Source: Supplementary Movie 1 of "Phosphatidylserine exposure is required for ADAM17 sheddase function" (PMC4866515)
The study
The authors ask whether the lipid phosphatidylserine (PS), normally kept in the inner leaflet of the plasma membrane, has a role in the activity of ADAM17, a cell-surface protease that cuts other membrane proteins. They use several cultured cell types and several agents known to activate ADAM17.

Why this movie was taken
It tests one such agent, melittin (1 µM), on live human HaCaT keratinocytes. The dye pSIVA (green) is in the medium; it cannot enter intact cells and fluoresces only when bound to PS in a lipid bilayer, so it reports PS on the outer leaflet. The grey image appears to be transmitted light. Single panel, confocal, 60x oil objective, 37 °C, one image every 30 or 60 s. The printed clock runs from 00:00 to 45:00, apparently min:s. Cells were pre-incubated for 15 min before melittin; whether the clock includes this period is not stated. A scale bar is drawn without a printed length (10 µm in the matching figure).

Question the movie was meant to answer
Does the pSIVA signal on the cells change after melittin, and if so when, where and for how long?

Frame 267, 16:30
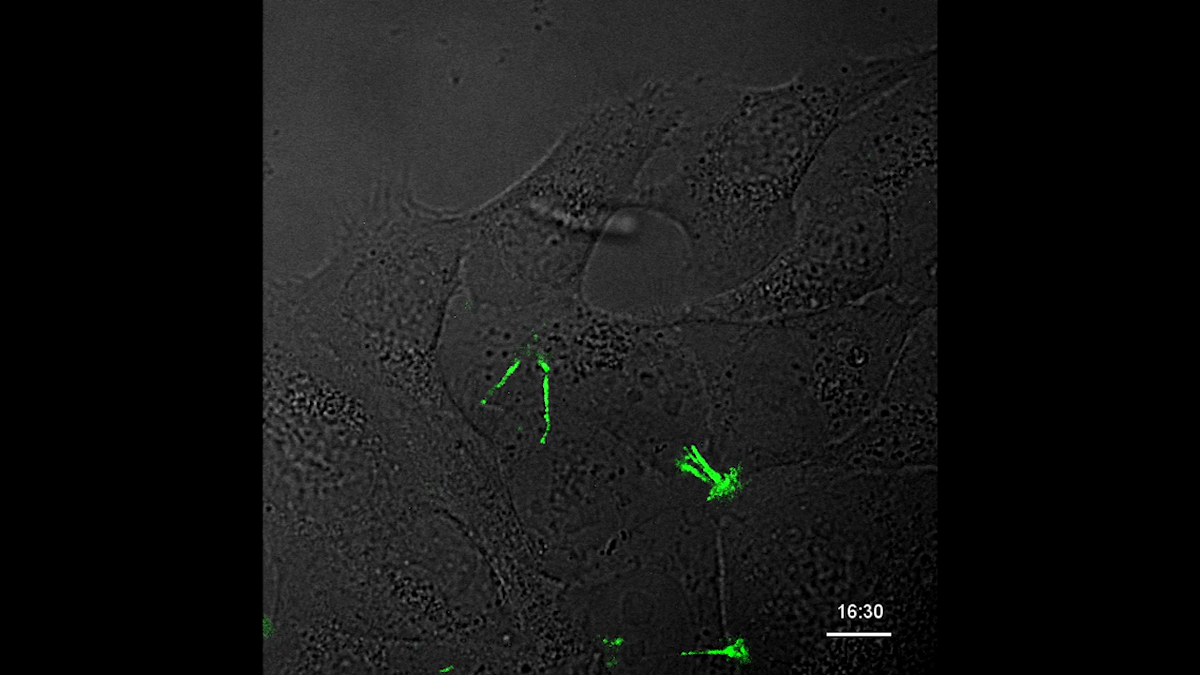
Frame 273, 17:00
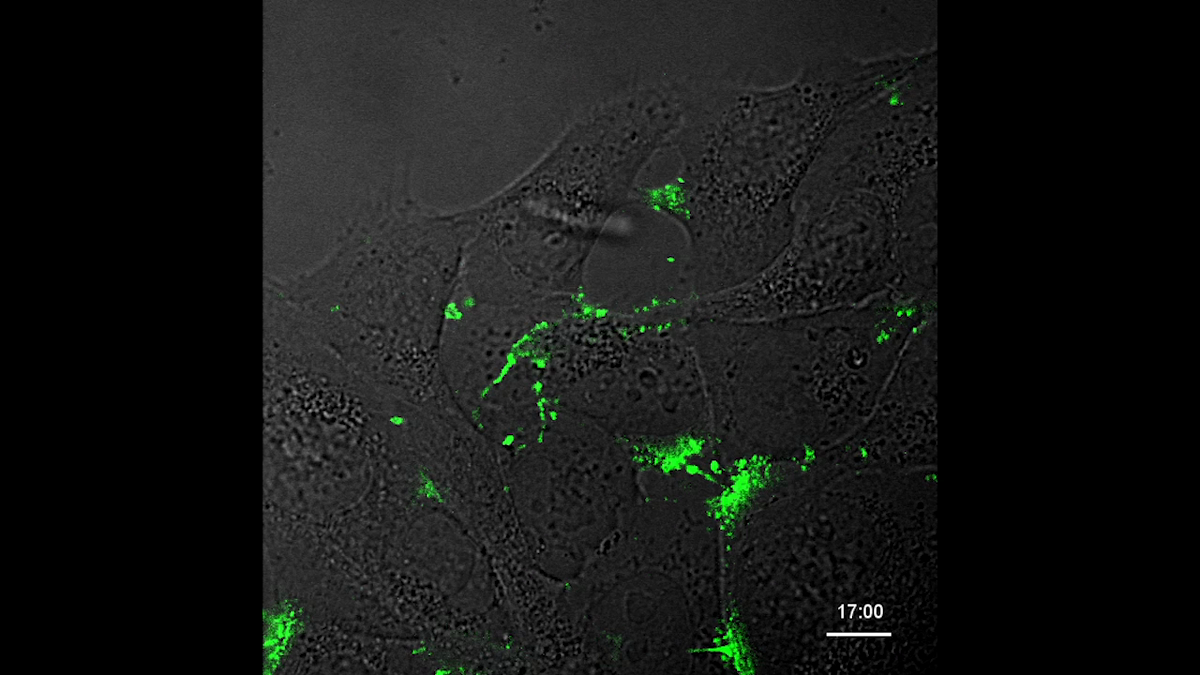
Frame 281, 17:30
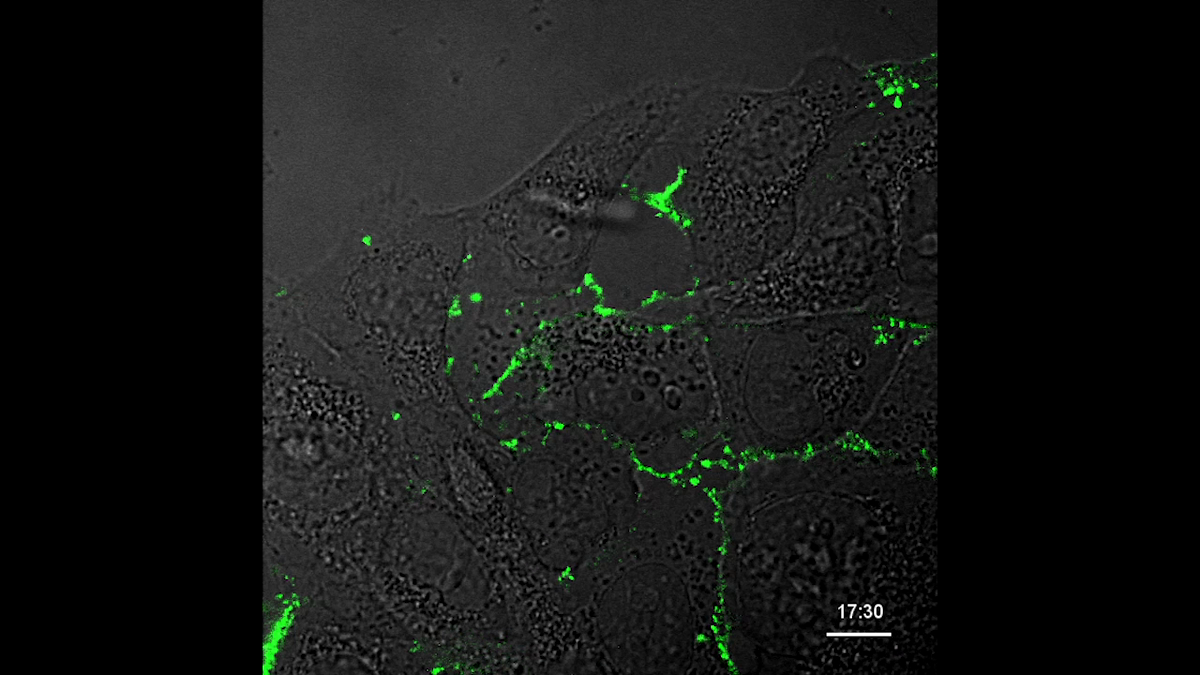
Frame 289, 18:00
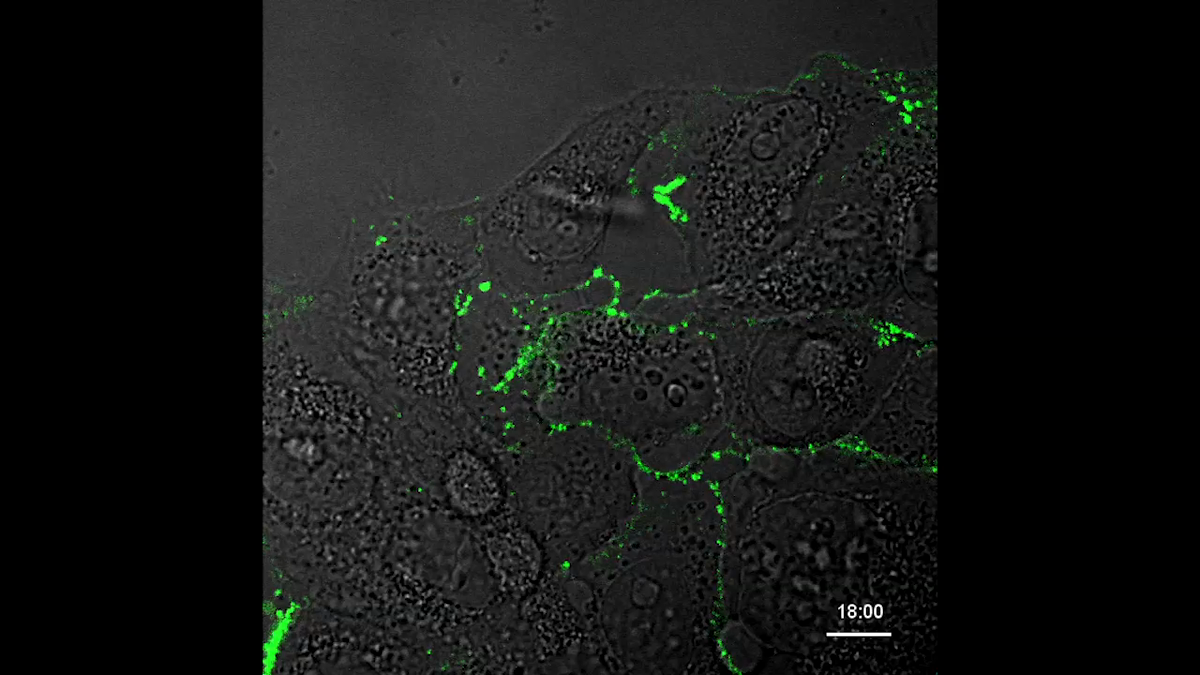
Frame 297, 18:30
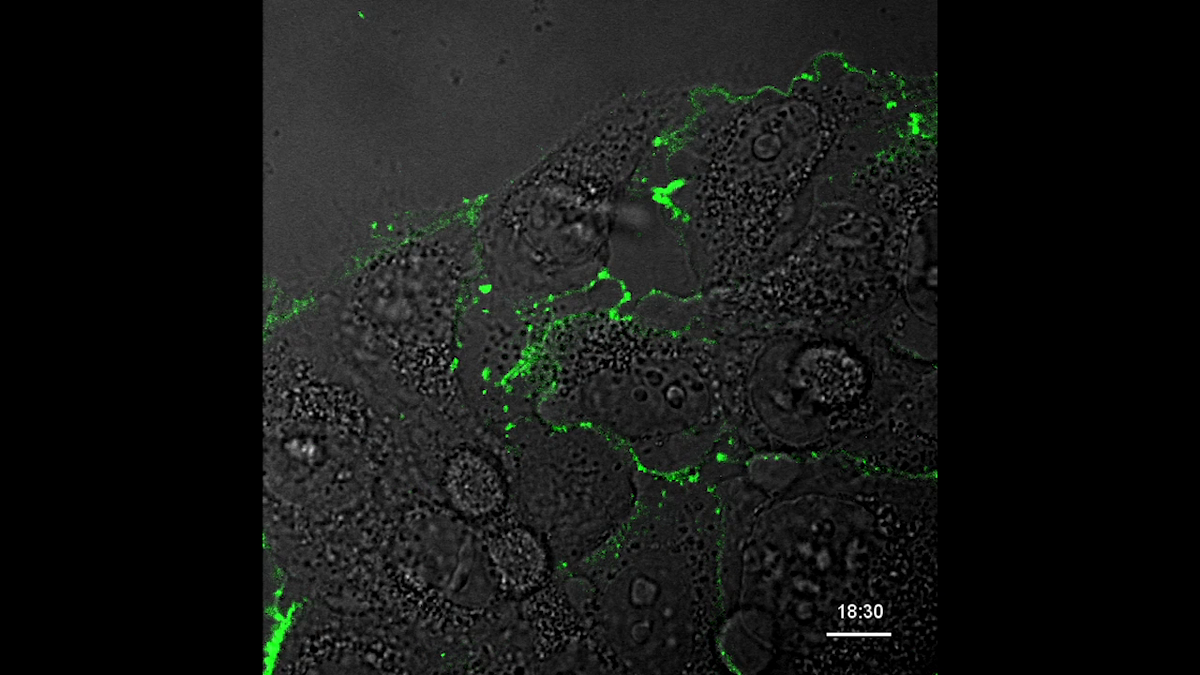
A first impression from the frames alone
PS exposure starts at sheltered contacts and reaches the most accessible free edge last, one cell margin at a time. Seen: at 16:30 pSIVA marks strands and junctional patches inside the sheet, and contacts are lined by 17:30. The margin follows later and cell by cell: the upper right cell at about 17:30-18:00, the leftmost cell at about 18:30, and the cell left of the gap at 19:00. That last cell then carries the brightest margin. Known: melittin arrives from the medium, so a purely access-limited effect should not favour contacts. Inference: contacts may hold more scramblase, P2 receptors or folded membrane, and each cell may have its own calcium threshold. Steep contact membranes and later steepening of the edge in a confocal section could produce the same order.

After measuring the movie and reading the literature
Many cell contacts expose PS before free edges
In one melittin movie, 7 of 12 measured contacts between cells showed the normally hidden lipid PS before any of the three free edges did, but three contacts came later than every free edge, and the movie cannot say whether the early contacts respond first or are only easier to see.

Tests that cannot be run come first. Deciding whether contacts truly expose PS earlier needs a membrane dye, z-stacks and calcium imaging; none exist here. There is one melittin field and no unstimulated movie.

Melittin entered near clock 15:00: Fig. 1a shows this field as 0 and 10 min. Images are 30 s apart, so single-image differences are at the limit of resolution.

What is seen. pSIVA appears at 16:30 as strands and a junctional patch inside the sheet. Of 12 contacts measured, 7 are half lit at 17.0-17.5 min, before any of three free margins (18.0, 18.5, 19.0); 2 tie with the first margin, and 3 come after all of them (19.5, 26.0, 34.5). Two of those three were partly lit early and faded. Margin times hold within 0.5 min across settings. No drift or focus jump accompanies onset. By 20 min, 76% of margin pixels but 60% of inside pixels that ever light have lit. So the margin trails many contacts, but is not last.

Margins do light cell by cell. In 3 of 3 marginal cells the edge is half lit one image after that cell's half-change in transmitted-light texture. With earlier texture criteria two of the cells tie, and three cells cannot carry more than a suggestion of a per-cell trigger.

I first thought interior cells simply responded sooner. The test went partly against me. If so, contacts should lag the earlier of their two cells as margins do; instead 5 of 11 precede it by half a minute, 2 coincide and 4 follow. With the z>4 criterion the counts are 3, 2 and 6, so the test does not settle the matter either way. The left|mid contact, between two marginal cells, precedes its owners by all three criteria.

The remaining explanations are that steep or doubled membrane in one optical section crosses the threshold sooner, which I favour, or that scrambling starts locally. Dark spiky margin structures that later turn green speak against geometry alone; late contacts speak against a general contact rule.

With ionomycin, 2 of 2 measured HaCaT contacts (16.0) precede 3 of 3 free edges (17.5, 18.5, 26.0), but one small cell lights its free edge before its inner outline. In PSA-3 cells lacking ethanolamine, both light by 17:00, judged by eye.

The paper reports spread and total area, not this order. Nine searches found no contact-first report. The pattern is real in this field, its cause is untested, and it extends no further than the cells counted.

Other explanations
1. Cell timing as the whole explanation of contacts-first, about 20%. For: central and LL cells change texture first (z>4 at 17.0); ionomycin contacts A and B border a cell that changes at 16.0-16.5. Against: the 5 of 11 contacts above; left|mid, between two marginal cells, lights at 17.5 (17.0-18.0 over settings) before either owner's half-change (18.0, 18.5). An underlapping third cell could rescue it.
2. True local priority at contacts (scramblase, calcium entry, confined agonist), about 20%. For: the same 5 of 11 contacts; 2 of 2 ionomycin contacts. Against: 3 of 12 contacts later than all margins; the reverse ionomycin cell; movie 5. Ionomycin needs no receptor, so P2 enrichment is not required there (inference).
3. Delivery front or other artefact, about 10% together: pSIVA was already present and adjacent margins differ by 0.5-1 min; no drift or focus jump seen. Whether melittin reached all cells at once is untested.

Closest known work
Nearest opened: PMC4866515 (source): same movie, same spread of PS within minutes; differs in giving total area only. Left as new: the early contacts and per-cell margin order, in one field. PMC6927242 (opened, passages): melittin raises PS exposure and ADAM10 shedding in COS7; no spatial time course in the passages read. PMC8880048 (opened, passages): review of scramblases and ADAMs; its reference list includes PS flip-flop at neutrophil uropods, a local pattern of another kind. PMC13738708 (tried; only a 2,827-character abstract was available): calcium and PS uncoupled across injured endothelium, tissue scale. Not opened, abstract only: PMC6491614 (ANO6 needs high calcium and minutes), PMC3594229 (local ATP calcium signals in HaCaT). Nine searches, limited to open titles and abstracts, returned no contact-first report.

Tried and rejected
Rejected: cell timing as the full explanation, after the owner-lag test. Discarded: a correlation with a pre-stimulus reference that included the compared frames and gave a false drop at 16:00; small texture windows, whose onsets scattered to 20-33 min. Kept: onset map (11), path coverage (30), settings test (36), texture with green masked (38). Limits: outlines and ownership were drawn by hand; overlapping cells make ownership uncertain; texture change is a proxy and its half-time is biased late, which would itself make contacts seem early, though it biases margins equally. Under the z>4 criterion the contact counts become 3 before, 2 with, 6 after, so the owner test is not robust.

